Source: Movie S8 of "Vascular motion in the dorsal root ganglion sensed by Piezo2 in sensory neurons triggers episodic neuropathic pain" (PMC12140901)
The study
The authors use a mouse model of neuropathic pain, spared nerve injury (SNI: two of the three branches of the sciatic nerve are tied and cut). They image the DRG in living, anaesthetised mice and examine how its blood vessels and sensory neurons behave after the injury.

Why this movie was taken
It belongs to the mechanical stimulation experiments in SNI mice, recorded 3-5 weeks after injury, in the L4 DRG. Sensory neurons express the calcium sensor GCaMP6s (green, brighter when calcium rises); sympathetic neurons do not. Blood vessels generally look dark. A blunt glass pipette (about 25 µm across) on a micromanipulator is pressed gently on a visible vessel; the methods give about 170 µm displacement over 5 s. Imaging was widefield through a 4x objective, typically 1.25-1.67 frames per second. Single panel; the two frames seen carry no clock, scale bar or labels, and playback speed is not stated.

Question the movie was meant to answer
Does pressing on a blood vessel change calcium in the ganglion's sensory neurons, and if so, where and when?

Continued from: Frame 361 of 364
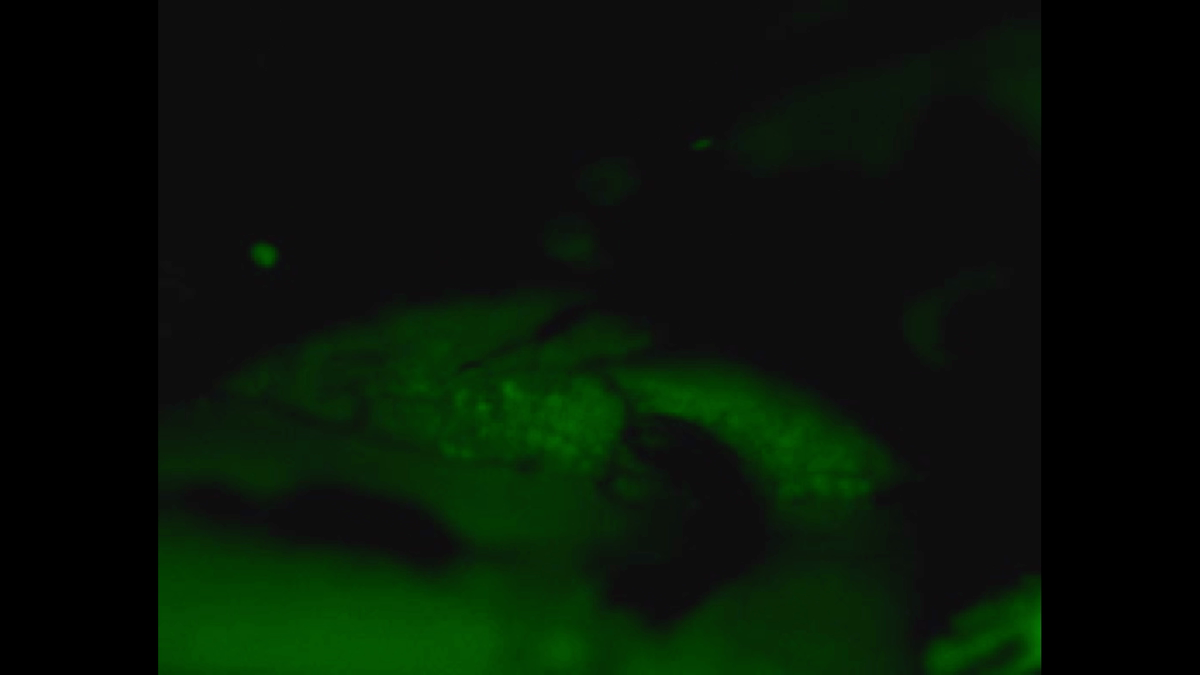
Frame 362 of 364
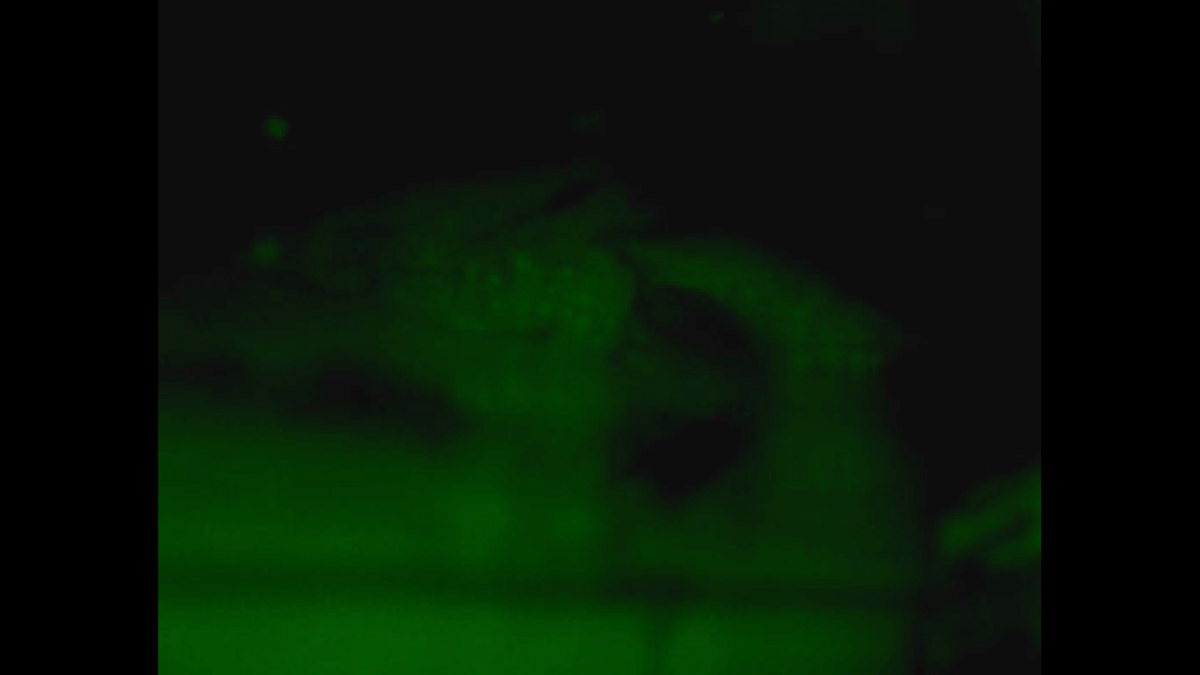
The whole preparation jumps within one frame, and the sensory neurons are carried along with no sign of a new calcium response. The ganglion, the arch, the particle and fragments beyond it and the striated bundles all shift by a similar distance in the same direction, so this is not a local dent like one a pipette would make. The animal, stage or field of view was probably moved, although a large body movement is possible. The uneven shifts of frames 314-330 were different in kind.

The neurons dim, but so do the particle and bundles, which hold no calcium sensor response to lose. The particle also appears at both its old and new positions, so the frame mixes two views and the dimming cannot be read as calcium clearance. The central cells, including those along the lower margin, keep their arrangement. Whether their calcium is still raised cannot be judged from this frame.

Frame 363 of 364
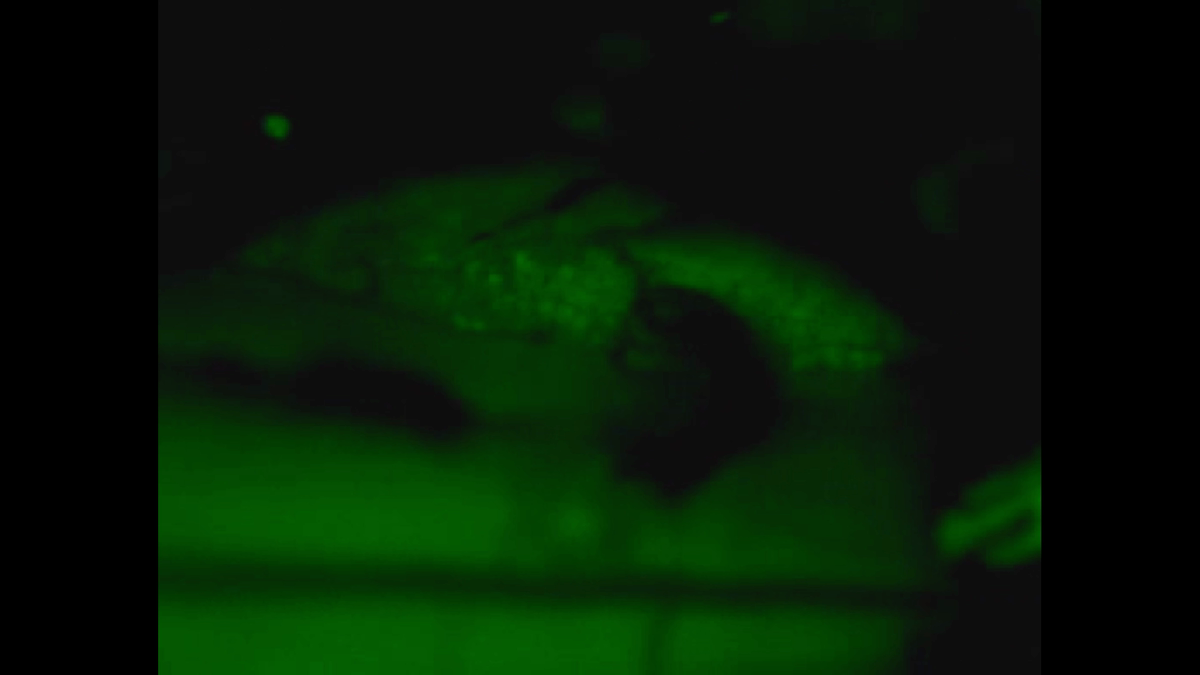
The sensory neurons come back into clear view after the jump, and their return shows no new calcium response. The central cell bodies, including the pair at the lower margin, keep the arrangement they had in frame 362. The particle and striated bundles brighten with them, while the curved gap darkens as the hazy overlay within it disappears. This fits the end of a mixed view rather than calcium entry, and confirms that the dimming at frame 362 was not calcium clearance.

A few central cells still stand out from their neighbours, so some of the earlier response may persist. However, rounded patches in the arch's far limb, probably neurons that showed no spreading response, now look nearly as bright as many central cells. Much of the remaining signal is therefore probably resting GCaMP6s, although different depths and focus make that comparison rough. No indentation or pipette is visible, so this frame cannot show whether the pressure has ended.

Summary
Sensory neuron cell bodies in the DRG lie among satellite glia and capillaries. They are usually quiet at rest, and GCaMP6s brightens when calcium enters them. Through frame 126 the neurons showed no convincing response, even while the ganglion was displaced from about frame 19 until it recoiled at 54-60, probably by the pipette; much of this stretch was out of focus. With the cell layer in focus from 95, a straight dark line, probably the pipette, ended among the neurons, and a dark patch formed at its end, clear by 121-123. The neuron beside it lit at 127-128. Activity spread cell by cell, to about 40 neurons by frame 198 and the outer flank by 246, while the first responders dimmed. Many cells stayed bright through 255-258, then faded slowly to 306 as a few edge cells still joined. Two of every six frames are repeats, so at the typical rate onset to 306 took about 70-95 s if none were skipped. From 314 the ganglion shifted and the patch vanished by 319, probably as the pipette withdrew. The neurons reappeared from 340, with no clear second response. The jump at 362 carried the whole preparation.

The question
The movie answers this partly. Calcium clearly rises in sensory neurons: first beside the dark patch at 127-142, outward through 150-246, then with a plateau and slow fade to 306. Stable focus rules out a purely optical cause. The patch comes before the first cell by about 2-3 s and an uneven tissue shift at 123 falls between them, so a press at this spot is the likely trigger. The response stays in the central ganglion; no spreading response appears in the arch. No frame resolves a vessel under the tip; a dark line along the lower margin is a candidate. In companion movies, pressing in a mouse with intact nerve gave no clustered firing, and pressing the cellular area in an SNI mouse lit a cell at the site without spread. These single examples fit a dependence on vessels and on SNI. Direct stretch, damage or spontaneous firing cannot be excluded in this movie alone.

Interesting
1. Recruitment spreads slowly outward (frames 128-246, with stragglers to 306), and later cells tend to lie farther from the start site. ATP, potassium or glial coupling may relay excitation; glial P2X7 signalling excites DRG neurons in vivo [PMC9330736]. The spread is fairly certain, the mechanism speculative. Test with purinergic or gap-junction blockers, plus ATP and glial calcium imaging.

2. Calcium stays raised far longer than a brief burst should allow, around 255-258 and beyond; single spikes decay with a time constant near 0.7 s [PMC5898788]. Continued firing, sustained entry, slow clearance or injury could explain this, as could lasting pressure, since the dark patch persists to 318. The persistence is fairly certain, its cause unknown. Test with simultaneous electrical recording, sodium-channel block, a membrane-integrity dye and presses of different duration.

3. The earlier displacement of the ganglion (frames 19-54) lit no neuron, whereas the small dent at 121-123 did. Position over a vessel, local pressure or focus could make the difference. The displacement is fairly certain, the silence less so because the cells were blurred. Test by pressing on and off labelled vessels with equal, measured force while the cell layer is in focus.

